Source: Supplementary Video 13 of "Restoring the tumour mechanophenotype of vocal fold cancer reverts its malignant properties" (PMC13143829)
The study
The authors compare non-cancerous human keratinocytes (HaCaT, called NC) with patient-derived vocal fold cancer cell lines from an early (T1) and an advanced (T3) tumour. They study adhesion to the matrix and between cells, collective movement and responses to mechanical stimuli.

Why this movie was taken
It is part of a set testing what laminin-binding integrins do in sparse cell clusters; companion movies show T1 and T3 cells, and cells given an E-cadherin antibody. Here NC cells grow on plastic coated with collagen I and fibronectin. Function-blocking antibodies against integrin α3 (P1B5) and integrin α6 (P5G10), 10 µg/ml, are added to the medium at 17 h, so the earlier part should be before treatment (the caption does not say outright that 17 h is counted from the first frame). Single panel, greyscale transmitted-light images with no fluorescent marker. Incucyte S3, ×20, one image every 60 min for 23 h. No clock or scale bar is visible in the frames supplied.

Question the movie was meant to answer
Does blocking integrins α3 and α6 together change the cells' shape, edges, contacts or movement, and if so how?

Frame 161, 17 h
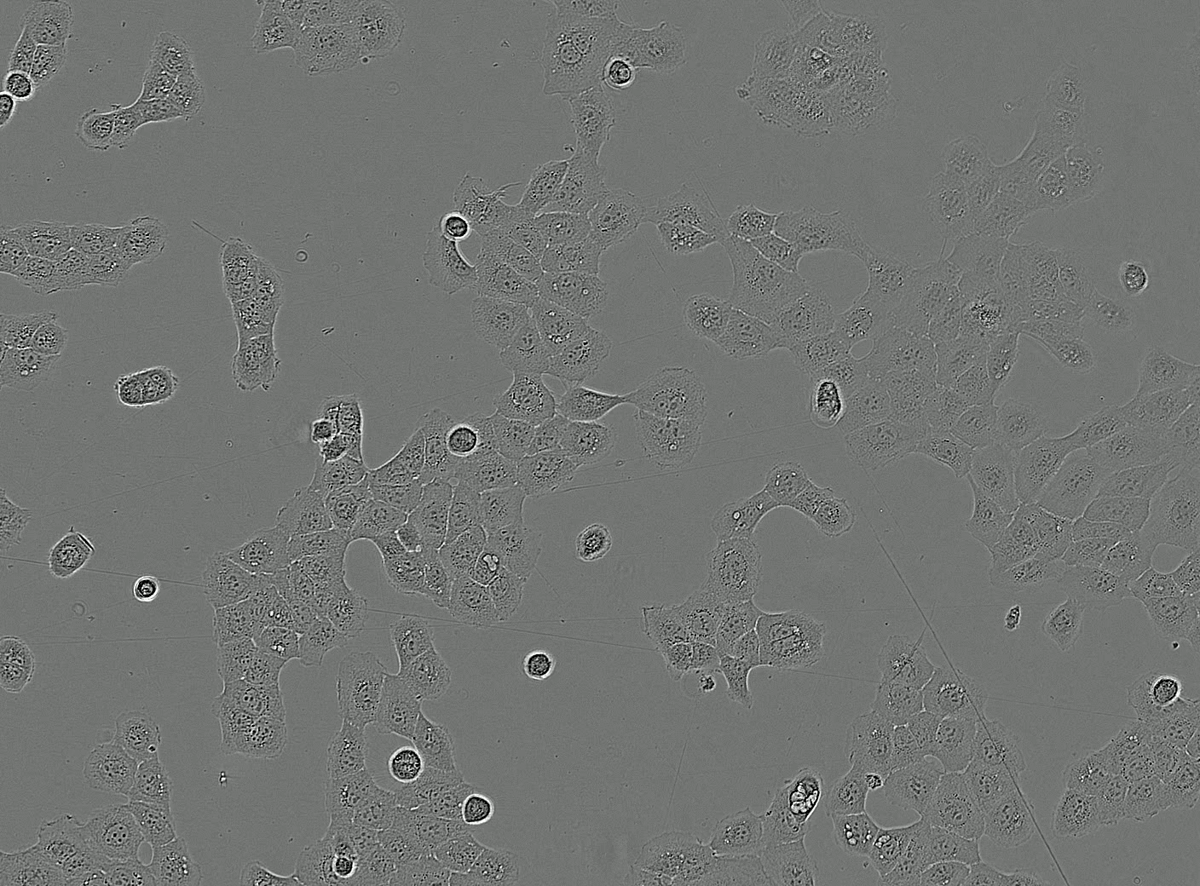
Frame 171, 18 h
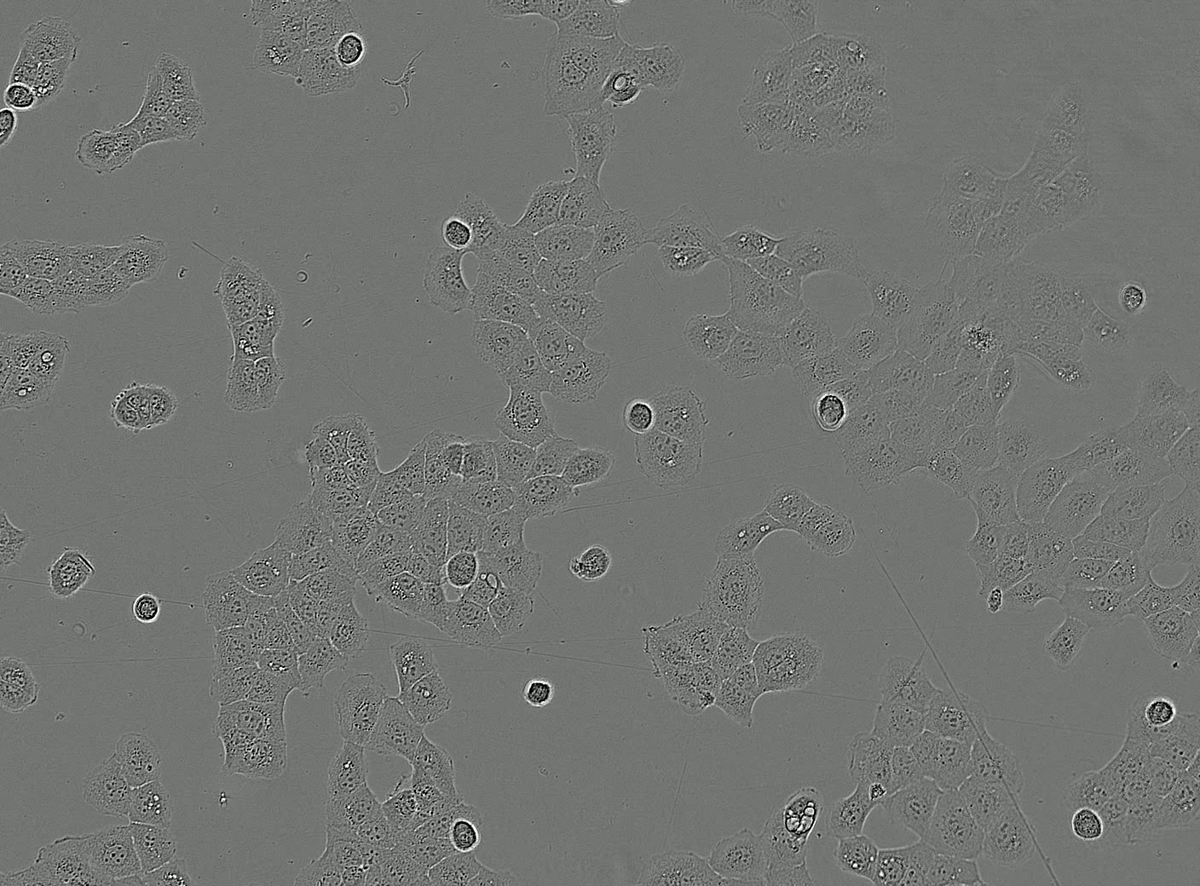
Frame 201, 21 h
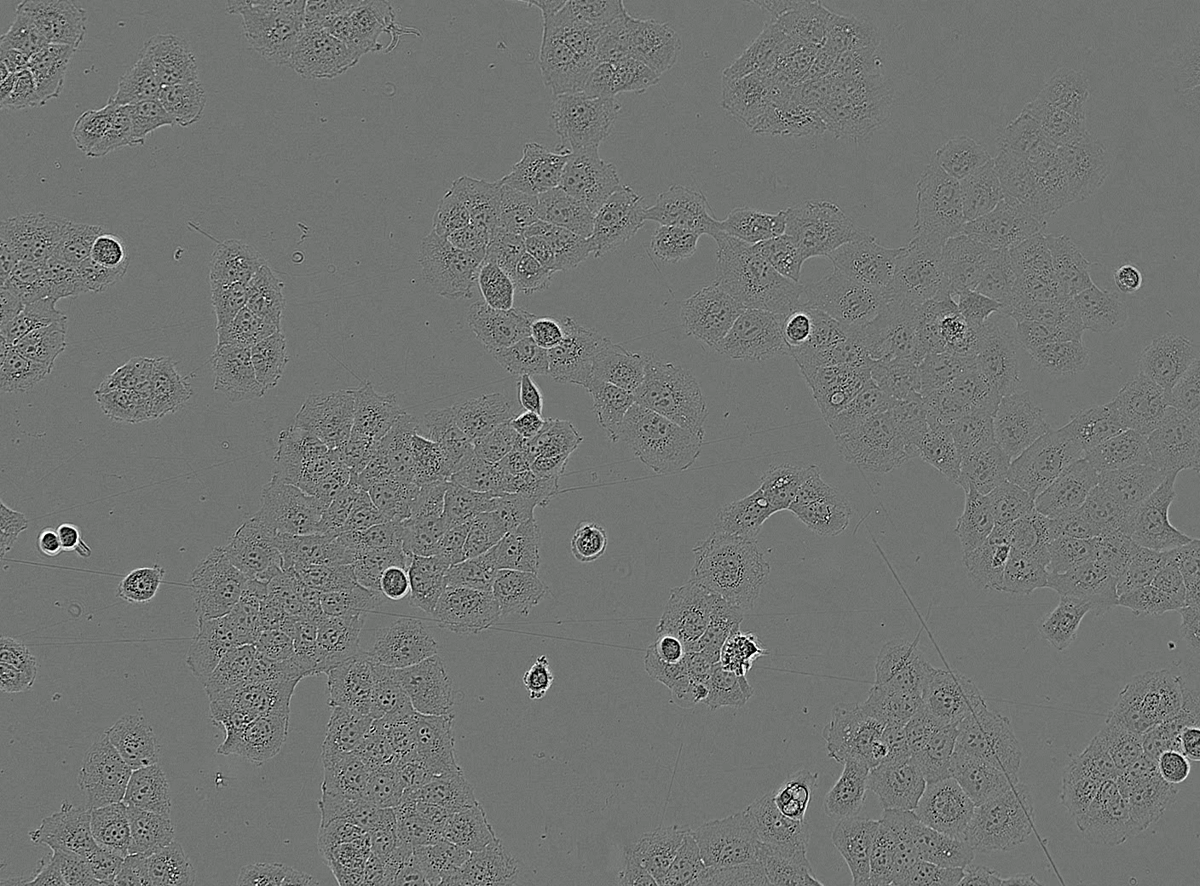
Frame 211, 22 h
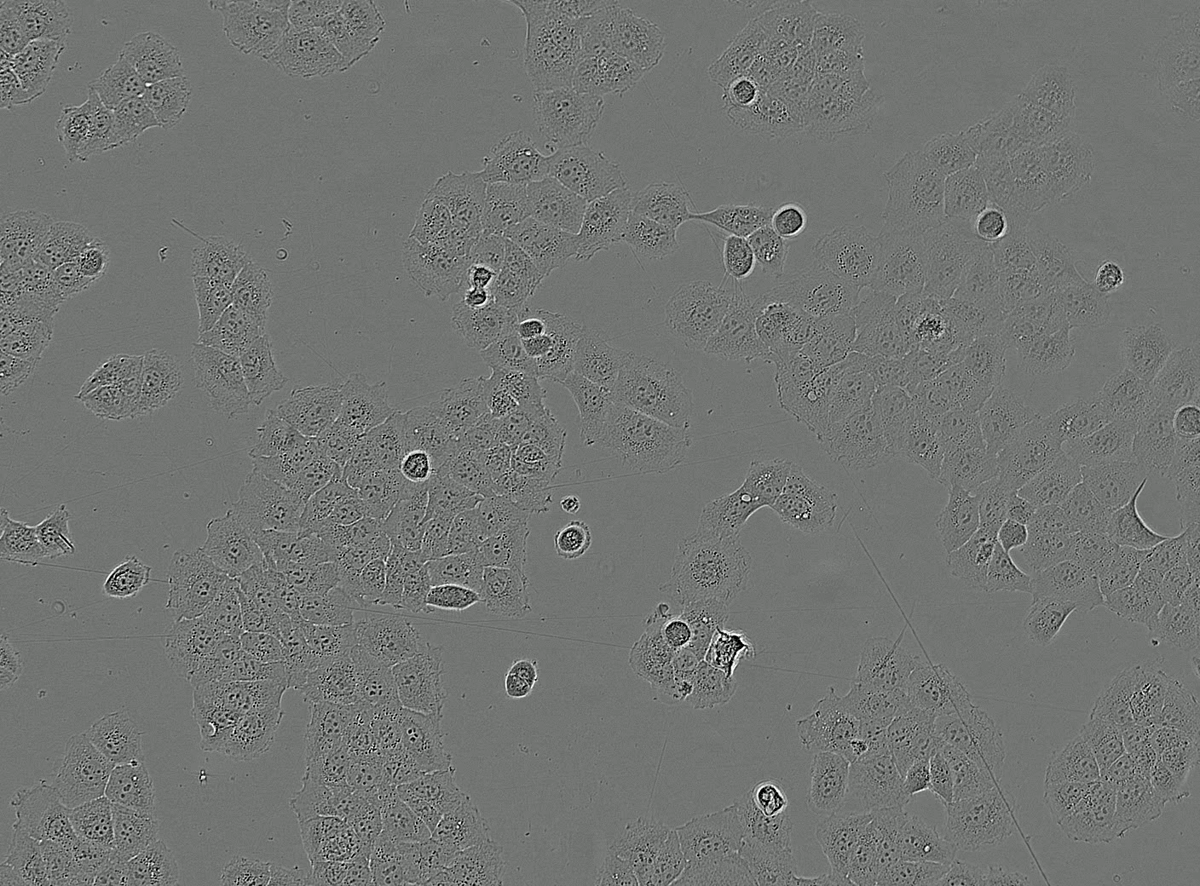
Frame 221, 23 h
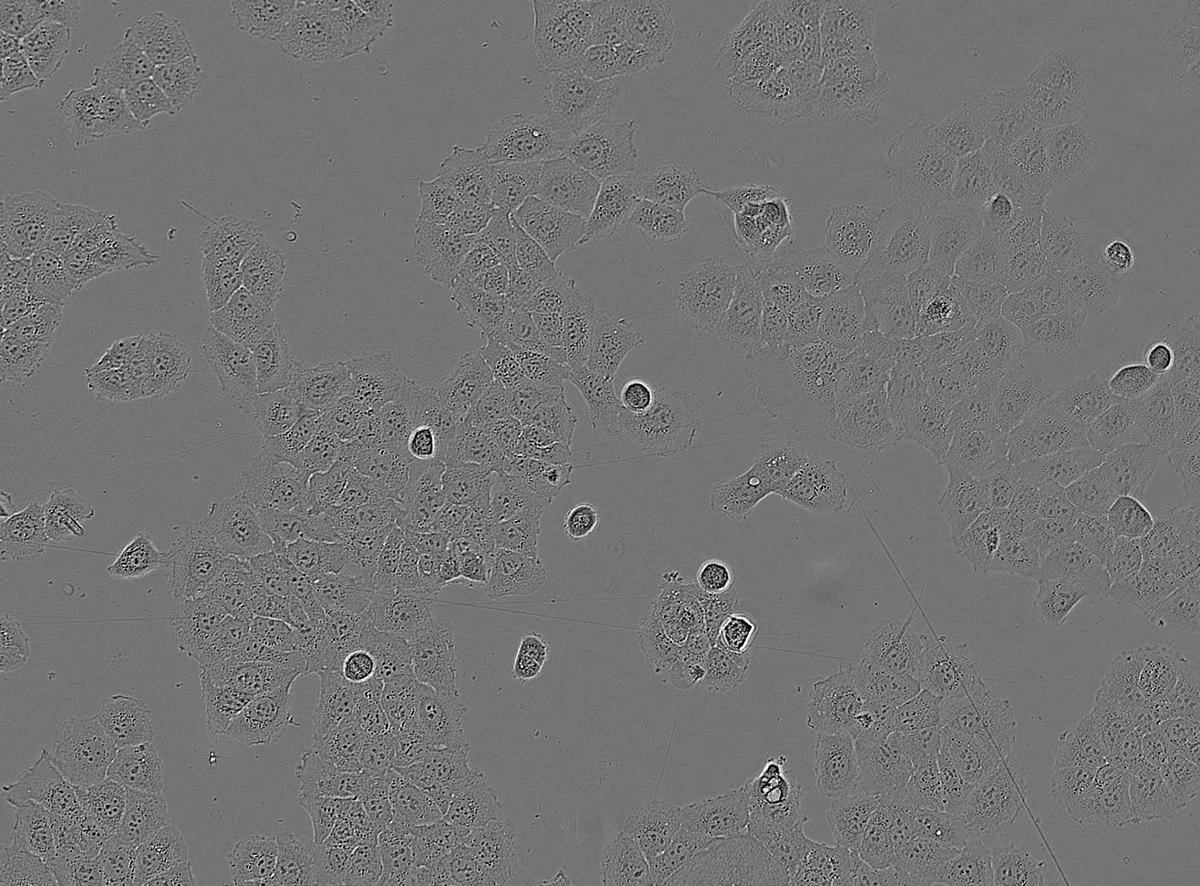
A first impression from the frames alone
Compacted cords and an arch keep their shapes instead of rounding up. Seen: after the collapse, a dumbbell-shaped group, a straight cord with a waist and a curved three-cell arch over bare substrate keep recognisable outlines for about 4-6 h. The cord mainly broadens late and the arch changes very little, while larger islands re-spread. Inference: a liquid-like tissue that had dewetted should round toward a disc. Persistent elongated shapes suggest pinning at a few strong matrix contacts, or solid-like junctional tissue, so grip may have been lost from the lamellae while a subset of anchors was spared. This qualifies the dewetting analogy in my summary.

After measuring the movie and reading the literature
Shrunken cell groups slowly rounden; nothing clearly unusual
After the antibody step, three of four isolated groups of skin cells kept their length within 5% for three hours, but all four became rounder in outline, and groups before treatment filled in their indented sides in the same way.

Tests that this finding needs and could not get: adhesion or actin staining after the antibody, a laser cut, and an IgG control for sparse clusters. So the cause is untested. The control that could be run, the same measurement before treatment, went against an unusual reading.

At the antibody step, human keratinocyte groups pull in their edges. The first reader saw a dumbbell, a cord and an arch keep their shapes instead of rounding up. After alignment on bare background, I measured every isolated group in the field without choosing by shape. Length stayed within 5% over three hours in 3 of 4. But the outline became rounder in 4 of 4, and aspect ratio fell in 3 of 4. Steady relaxation was the reader's own refuting sign, so the observation holds only for length, and for the one arch, whose concave radius wanders between 23 and 32 px with no trend. The arch is joined to a larger island until about 211.

Dumbbell and cord become rounder while their area grows by about 40% and their ends move 1-2 px over three hours. This looks like sideways re-spreading of attached cells rather than a drop pulling in its ends. I first read the faster filling of concave sides as a feature of the treated cells. Before treatment, the same bias appears in 16 of 18 NC windows and 26 of 27 T1 windows, so it is general, or partly a product of measuring noisy outlines. Outlines also overlap no better after treatment (0.67-0.81 over three hours) than before (median 0.78). An apparent slowing of NC edges depends on the threshold; in T1 it does not.

End anchors are not shown: ordinary convex margins are nearly as still as tips in dumbbell and cord, although the cord leans slightly the other way in a second measure. Solid-like tissue is not needed to explain held length.

Other lines are mixed: length held in 3 of 6 T1 and 1 of 2 T3 groups; one T1 group collapses; a T3 neck thins.

The paper already reports retraction and slowing from these movies. Its integrin figures contain no sparse-cluster panel, and the three further figures opened show other experiments. Lasting concave arcs are known in single cells. What remains is a modest set of outline measurements on four groups: ordinary re-spreading is the best reading.

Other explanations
1. A few strong anchors at ends and arch feet (about 15%). Needed test: adhesion staining after the antibody; cannot be run. For: ends of 2 of 2 groups measured (dumbbell, cord) move 1-2 px in 3 h. Against: ordinary convex margins are almost as still, +0.5 versus 0.0 px for dumbbell tips and +1.0 versus 0.0 for cord tips; in the oval convex edges advance +6.5. In a check the cord gives convex +2.2 versus tips -1.0, slightly for end-anchoring.

2. Solid-like junctional tissue (about 15%, may coexist). Needed test: laser cut or recoil; cannot be run. For: length kept in 3 of 4; arch stable in 1 of 1. Against: 4 of 4 become rounder; outlines overlap no better than before treatment; substrate attachment alone explains held length.

3. Slow liquid-like rounding (about 15%). For: circularity up in 4 of 4 NC groups, aspect ratio down in 3 of 4. Against: ends do not retract in 3 of 4, area is not conserved, arch does not relax, T1 aspect ratio falls in only 1 of 6.

4. Artefact (under 5% for the held length): jitter removed, distinct images; contrast does affect before/after comparison.

5. Medium exchange rather than antibody as cause of the initial retraction (about 10-15%): no IgG cluster control; the E-cadherin movie, by eye, lacks it.

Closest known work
Nearest: PMC13143829, the source (opened). Same movie; reports retraction and slowing. Left as new: only the outline measurements of 4 NC groups.

PMC8391736 (opened in part): single U2OS cells hold circular concave actin arcs between adhesion sites, radius set by line tension over surface tension. Same: lasting circular concave edge, as in the 1 arch here. Differs: single cells, patterned sites, no integrin block, actin imaged.

PMC12527913 (opened in part): MDCK gap edges use lamellipodial crawling at convex edges and purse strings at concave edges. Same: curvature-dependent edge behaviour. Differs: monolayer gaps.

PMC10482382 (not opened, abstract): actin cables pull cells forward at concave fronts. PMC3341393 (not opened, abstract opening): keratinocytes deposit laminin-332, which supports tight adhesion and suppresses migration.

No paper found on outlines of small keratinocyte groups after α3α6 block.

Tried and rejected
Withdrawn after the check: concave-first refilling as an effect of the treatment (16 of 18 NC pre-treatment windows show it too); measured slowing in NC (lost at threshold 4.0); 'keeps outline' as a stability claim (3-h overlap 0.67-0.81 after versus median 0.78 before).

Earlier rejections: first loose segmentation; first arch fit, rms 6.7-7 px, redone; cord from 211 (merged with a neighbour); dumbbell at 151 and 221 and oval at 211 and 221 (touch the box); area before versus after (contrast change); E-cadherin movie overlap (debris). T3 windows in a check were cut off in the printout and are not used. The a check groups exclude those touching borders, under 2500 or over 45000 px2. Literature searches: checks.

